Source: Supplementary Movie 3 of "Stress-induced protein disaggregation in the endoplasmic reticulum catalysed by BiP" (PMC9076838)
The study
The authors put a HaloTag-based reporter protein in the endoplasmic reticulum (ER) of living mammalian cells, in a wild-type form and in destabilised, aggregation-prone variants, and ask how the ER handles these proteins with and without ER stress.

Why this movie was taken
It is one of a set used to measure how long the reporter lasts. CHO-K1 (hamster ovary) cells stably expressing the wild-type, ER-targeted HaloTag were plated at low density and grown overnight. They were labelled for 6 h with the red fluorescent HaloTag ligand TMR (0.25 µM), then washed into fresh medium. Only HaloTag labelled during that pulse should be red; protein made later is dark. No stress drug is listed for this movie; companion movies show a destabilised variant (K73T) and tunicamycin treatment. Single panel, red fluorescence channel, Incucyte automated microscope, 10× objective, one image every 4 h; printed clock 0 h to 1 d 8 h (9 frames). Field 0.88 × 0.65 mm; scale bar 200 µm.

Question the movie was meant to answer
What happens over time to the TMR signal of the labelled wild-type protein in unstressed cells, taking account of how much of the field the cells cover?

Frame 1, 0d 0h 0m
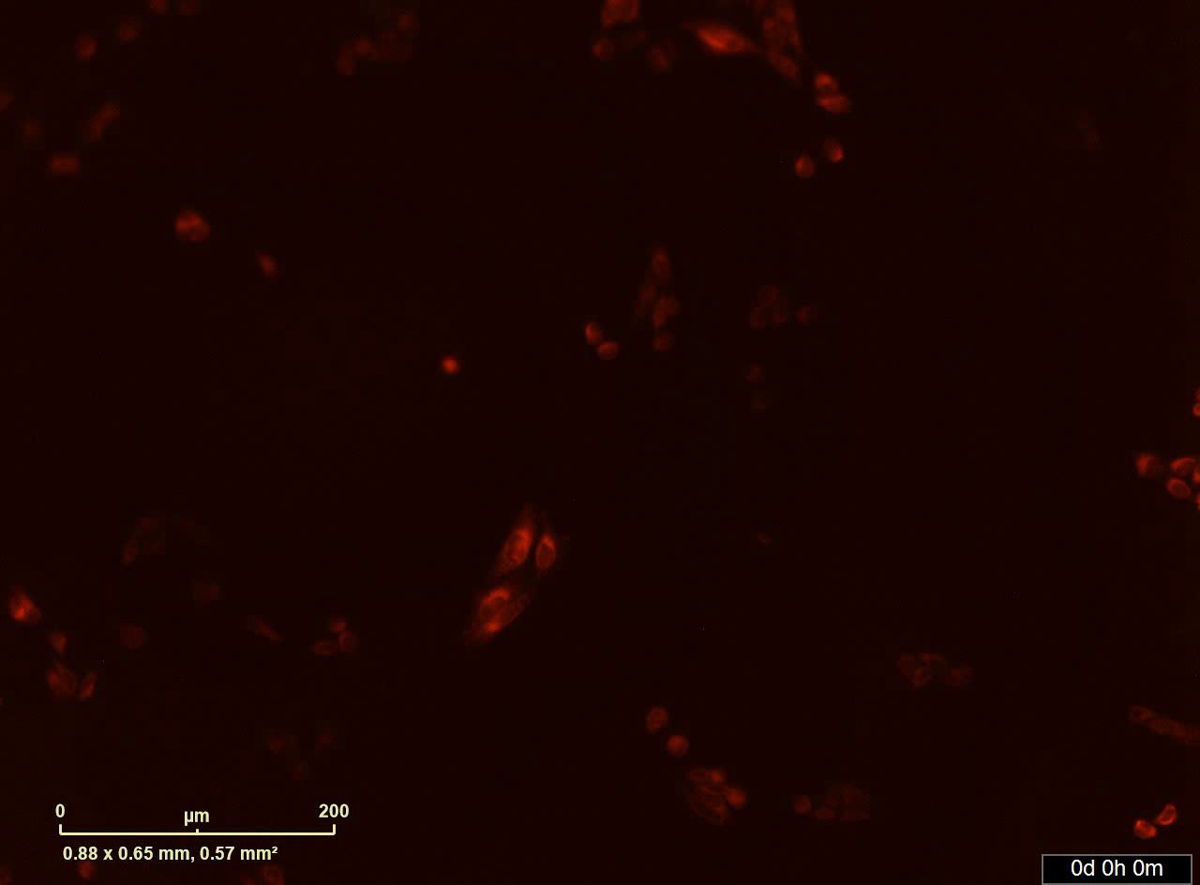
These CHO-K1 cells carry a HaloTag reporter in the lumen of the ER, the compartment where secretory proteins fold and are quality-checked. HaloTag binds its TMR ligand covalently, so the 6 h pulse marked one cohort of molecules. Anything made after the wash should stay dark, but only if no free ligand remains; HaloTag ligands can linger in cells even after several washes [PMC7255903]. From here a cell can lose TMR signal by destroying the protein (ER-associated degradation through the proteasome, or delivery to lysosomes), by exporting it, or by bleaching. Division is different: it splits a fixed cohort between daughters, dimming each cell while conserving the total. That is why signal must be weighed against the area cells cover, and why the total in one family is a useful test. A well-folded wild-type protein in unstressed cells would be expected to give quality control little reason to remove it.

At the start of the chase, the cells sit sparsely, singly or in pairs and small clusters, some probably recent sisters, with ample room to proliferate. In the spread, spindle-shaped cells near the centre, TMR surrounds a darker nucleus and thins toward the cell ends, as expected for ER, although 10× cannot resolve its tubules or sheets. Many others are compact and rounded, either loosely attached, dividing or unhealthy. Brightness differs widely between cells, probably reflecting uneven reporter expression, with shape and focus contributing; the dimmest cells may escape detection.

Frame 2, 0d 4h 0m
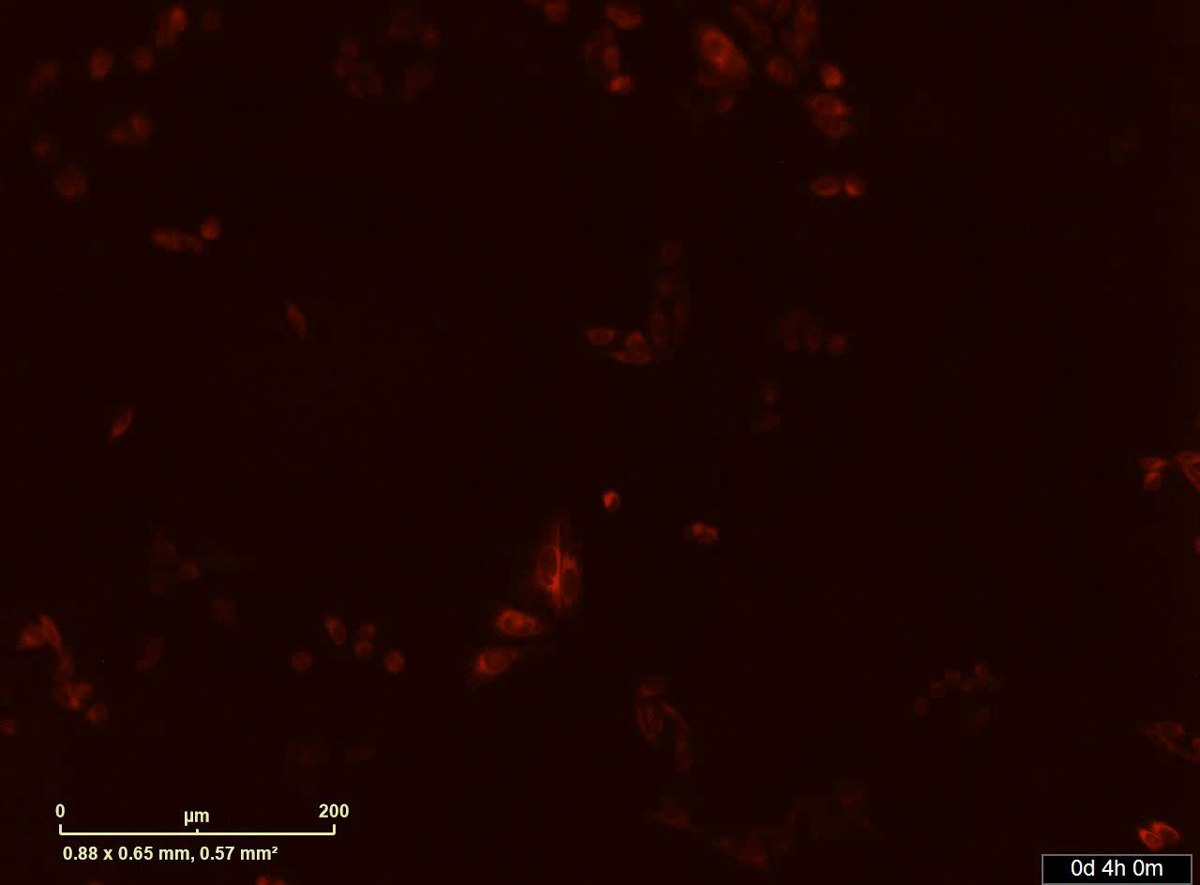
The labelled cohort largely persists through the first 4 h while the cells spread and move around it. TMR still rings darker nuclei in the larger cells, with no obvious shift to bright puncta, so the protein probably remains mostly in the ER, though 10× could miss small lysosomes. Several cells look dimmer, but those same cells are often flatter: near the lower edge, compact cells have given way to elongated, fainter ones. Flattening spreads the same protein over more area, so lower brightness alone does not show degradation.

In the central group, the lower bright body has given way to two separate cells, each with its own TMR-rich cytoplasm. That fits either a division sharing the cohort or two overlapping cells moving apart; a 4 h gap cannot decide. The bright line between the upper two cells probably marks thick or overlapping edges. The spreading suggests that at least some of the rounded cells noted earlier were viable. Some isolated cells changed position too far to be traced.

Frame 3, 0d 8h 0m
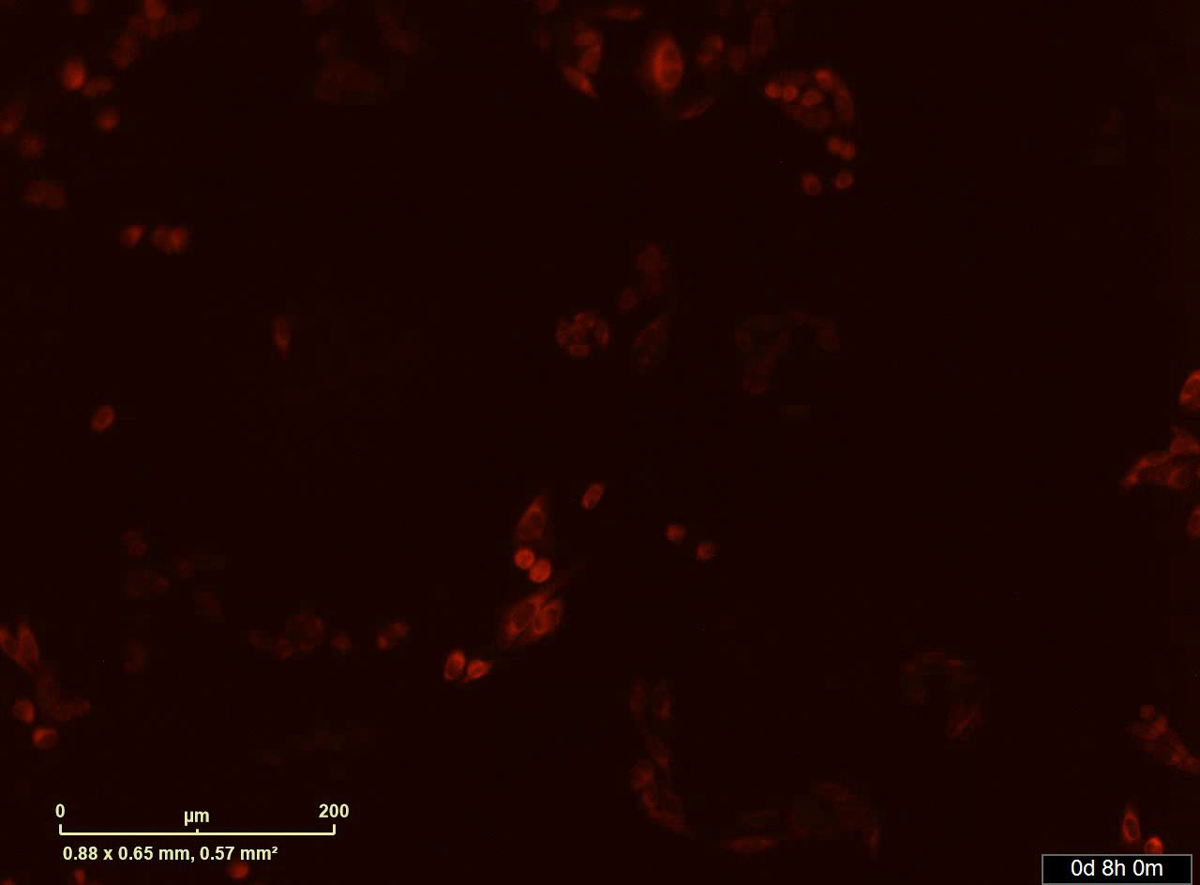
The labelled cells are now dividing and handing TMR-labelled HaloTag to their daughters. The central group has gone from four cells to about seven, while its nearest neighbours remain nearby as separate cells, so division explains the gain better than arrivals. The two smooth, round, touching cells look like sisters just out of mitosis, and the small pair below them probably comes from another division. Such near-synchrony could reflect recent common ancestry, but 4 h sampling hides the mitoses and the exact lineages.

Both members of each pair carry clear TMR, as expected when the ER is partitioned at cytokinesis. Their brightness is close to that of the earlier, larger cells, partly because rounded or compact cells stack their ER in a thicker layer. Sharing alone does not account for it, though: the central group's summed light has risen by roughly a fifth, and a lone cell at left, still undivided, has gained about a quarter. Rounding and focus could contribute, but a sealed cohort should not grow, so leftover ligand may be labelling more HaloTag. The faint clusters flatten and their peaks fade, yet they cover more area and their totals do not fall. No widespread loss of labelled protein is apparent.

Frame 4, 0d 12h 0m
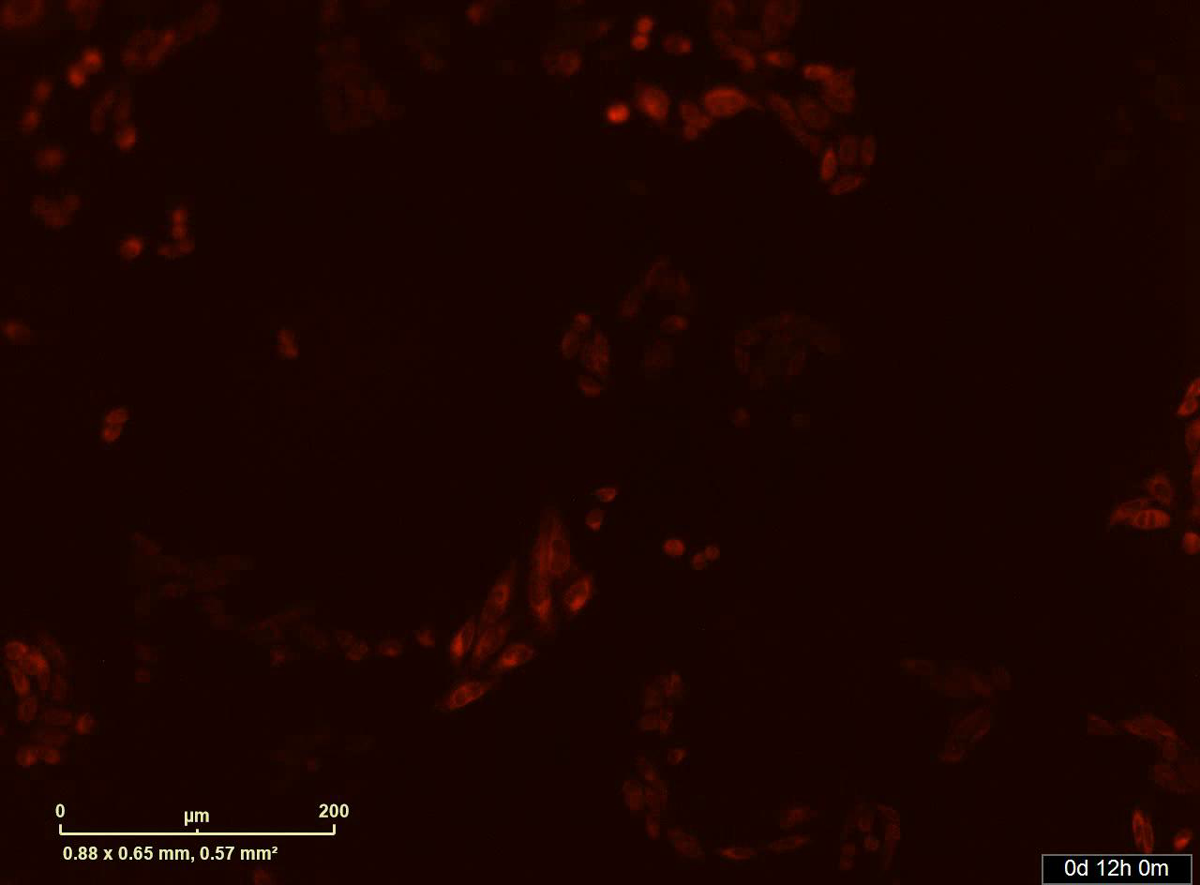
The cells that had rounded up have re-entered interphase shape and spread, each still rich in labelled HaloTag. In the central group, the smooth, touching pair is gone and about eight spindle-shaped cells fan out in its place, supporting the reading of those two as fresh, viable daughters. Division continues elsewhere: the compact cell just above this group is now two small cells, one of the separate pair beside it also appears to have become two, and the lone cell at left is now a touching pair.

TMR covers about a third more area at almost unchanged brightness per area, so total light has risen by nearly the same factor. A fixed, long-lived cohort would keep its total and thin out as it was shared. Instead the new pair at left holds about half as much light again as its single parent, a gain hard to explain by arrivals because that family is isolated. Probably some HaloTag is still being labelled by retained ligand, which would mask any slow turnover or bleaching.

Several spindle cells are brightest on one side of a dark nucleus. That is probably thick perinuclear ER, although some signal in the Golgi or lysosomes, which also gather there, cannot be excluded at 10×.

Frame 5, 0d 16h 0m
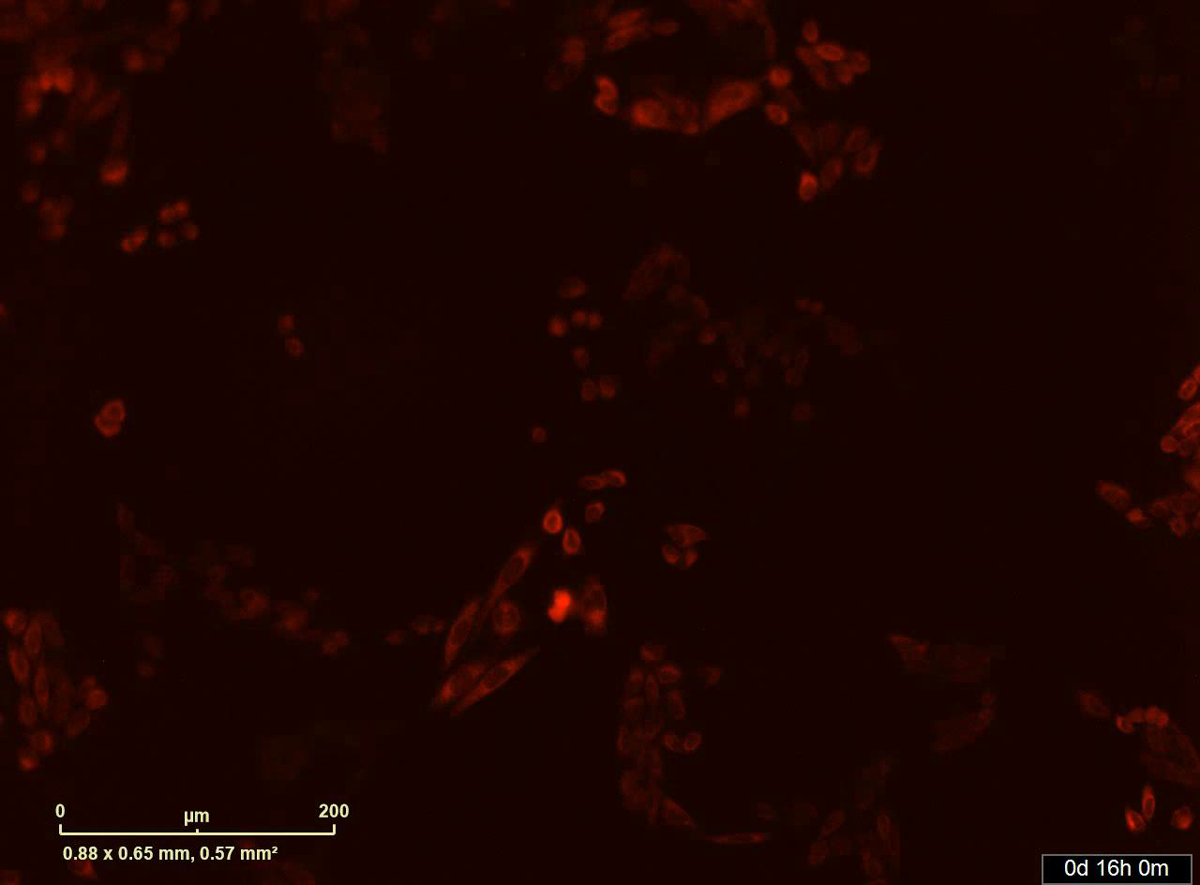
The cells keep proliferating, and their labelled HaloTag grows with them rather than being visibly cleared or diluted. The compact group above centre has separated into about seven small cells from four or five, the isolated cell to its left is now two, and the curved cluster near the lower edge is more populous; division is the likeliest cause, though separation of overlapping cells could add to the count.

In the central group, the large upper cells have changed shape or moved, and one bright, two-lobed body now stands out. Rounding has probably stacked its ER into a thicker layer. Two lobes suggest late division, but a shrinking, dying cell could look similar. Nearby oval cells show TMR ringing dark nuclei, consistent with continued ER retention.

Sharing predicts that families should dim as they divide, and they do not. Light per covered area is steady or slightly higher than 4 h earlier while the covered area grows by about a quarter. The isolated family at left, now two or three cells, is brighter as well as larger, with about 60% more total light. Retained ligand labelling further HaloTag explains this best, so slow turnover could be hidden beneath it.

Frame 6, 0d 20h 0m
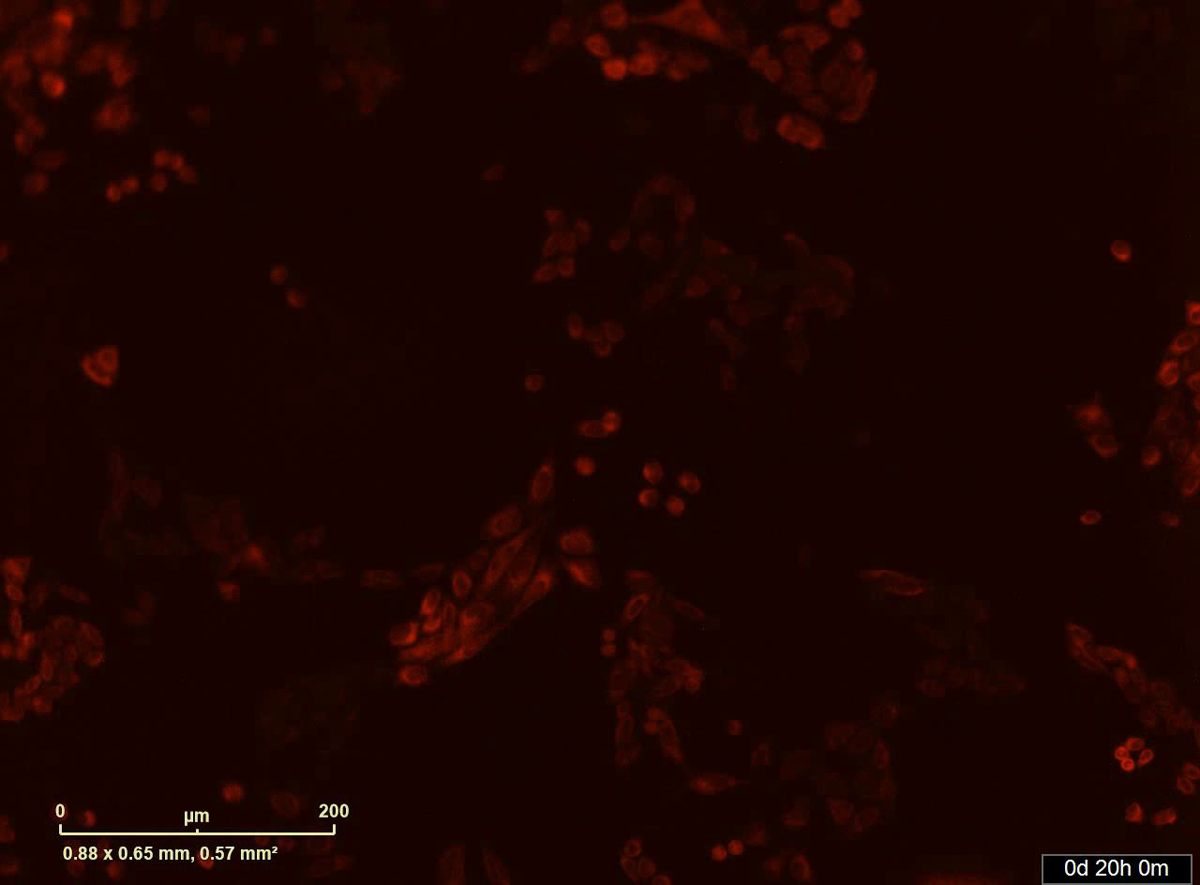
The central cells have gone through another round of division, packing roughly fifteen smaller cells, many with TMR around a dark nucleus, where there were about nine. The bright two-lobed body is gone and no equally bright cell remains. The most likely explanation is that it finished mitosis and its daughters spread and thinned their ER, though a dying cell that detached would also vanish. Elsewhere, a trio to the right of this group is now four rounded cells, and near the lower right about three cells have probably become six, four of them in a tight cluster, although a neighbouring group could have supplied some.

The trio's descendants together hold over a third more light than 4 h ago, so each keeps about as much as its parent instead of a diluted share. The few cells that did not divide show no loss either: the isolated pair at upper left and the single small cell above the central group have the same or slightly more summed light. Any turnover or bleaching is therefore matched or exceeded by new labelling, probably from retained ligand. These cells cannot give a clean rate of loss.

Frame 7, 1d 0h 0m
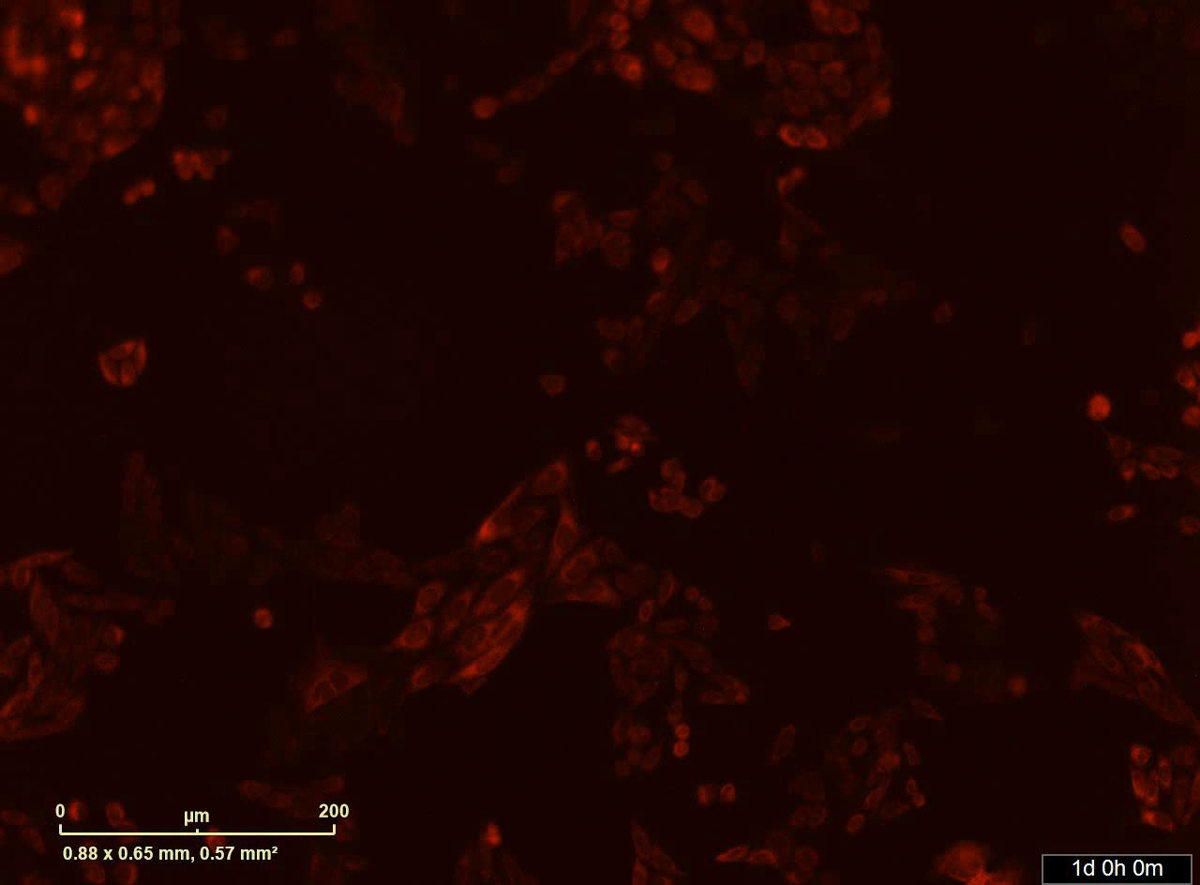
The labelled cells are mainly growing and spreading between divisions, and TMR still outlines individual cells a day into the chase. In the central group the cell count changes little, but the cells are larger and more elongated, with TMR ringing dark nuclei and thinning into tapered ends. The compact cells at the left edge have likewise become spindles, and the four round cells right of centre have flattened into a touching group. Their brightness falls as they flatten, yet the family's total light rises by about a fifth, so the dimming is spreading rather than loss.

A spread cell near the right edge appears to have rounded up and brightened, probably at mitotic entry, as its ER stacks into a thicker layer. Small bright bodies above the central group could be recent daughters or fragments of a dying cell. Left of the central group, a spread cell shows two dark compartments side by side, probably two nuclei, and a much larger bright cell is entering across the lower edge.

The single cell above the central group has enlarged and holds about half as much light again, without dividing. The isolated four-cell family at left also keeps gaining, each member holding about as much as its lone ancestor did at 8 h. For the field as a whole, area now grows slightly faster than signal, the first hint of dilution or turnover outpacing new labelling. There are no widespread puncta.

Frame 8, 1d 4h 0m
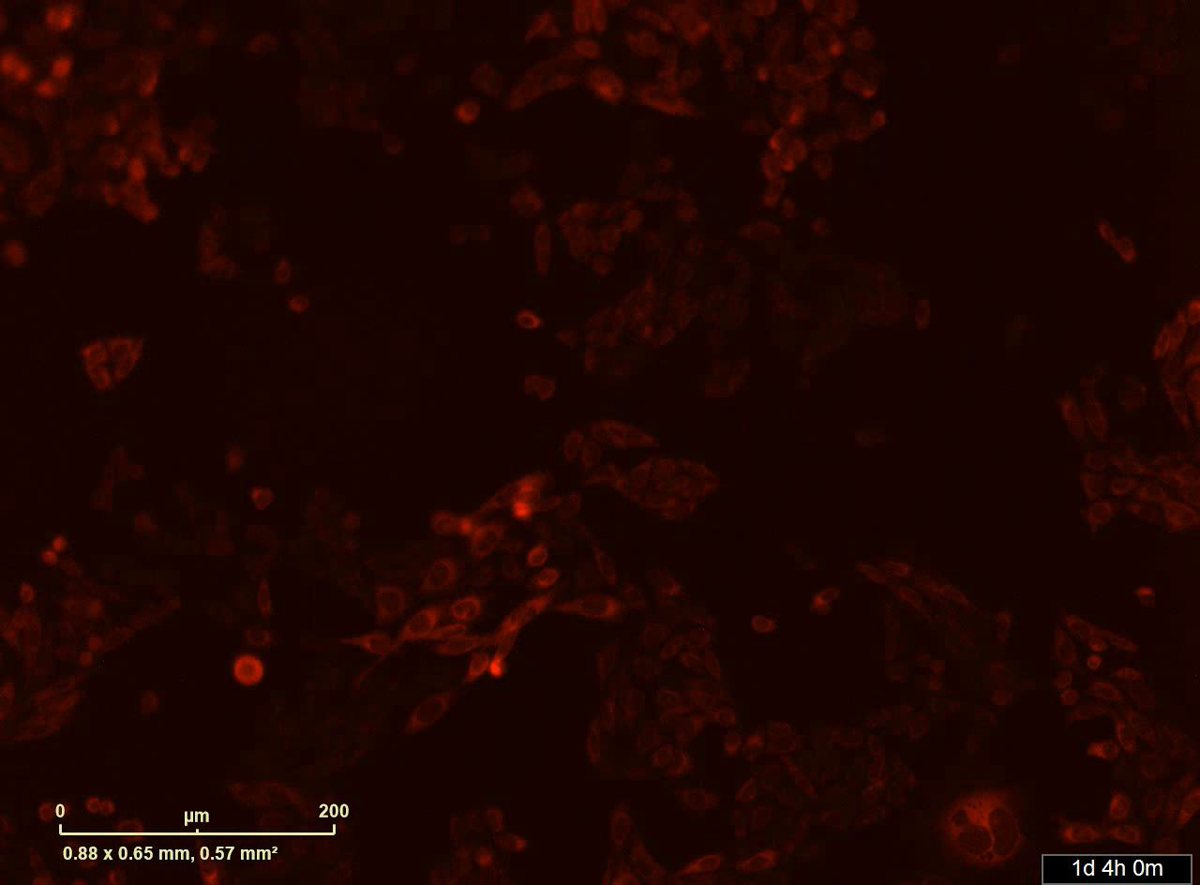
The cells are still dividing and moving more than a day into the chase, with TMR outlining their ER across a growing area. The central group has loosened into more, mostly smaller cells, many with TMR around a dark nucleus. Two small ovals lying together there are probably sisters. Right of it, the four-cell family has spread into a flat, tightly joined island of more cells. The single cell at upper right is now two-lobed, consistent with division.

The small bright bodies above the central group have given way to spread cells, so they were more likely recent daughters than fragments. The rounded cell near the right edge is replaced by two elongated cells, supporting mitosis. A large, smooth round cell now left of the central group is probably entering division; the spread, apparently binucleate cell nearby has gone and may be its source, though movement prevents proof.

The very large cell at the lower right has moved further into view and holds TMR around several dark compartments, either multiple nuclei (perhaps from failed cytokinesis) or vacuoles.

Signal per covered area falls by about a tenth as area grows faster than total light. Cells differ: the single cell above the central group is larger and holds over a third more light, whereas the undivided pair at upper left has lost about a fifth. That loss could be turnover, bleaching or focus, but dilution by division cannot explain it.

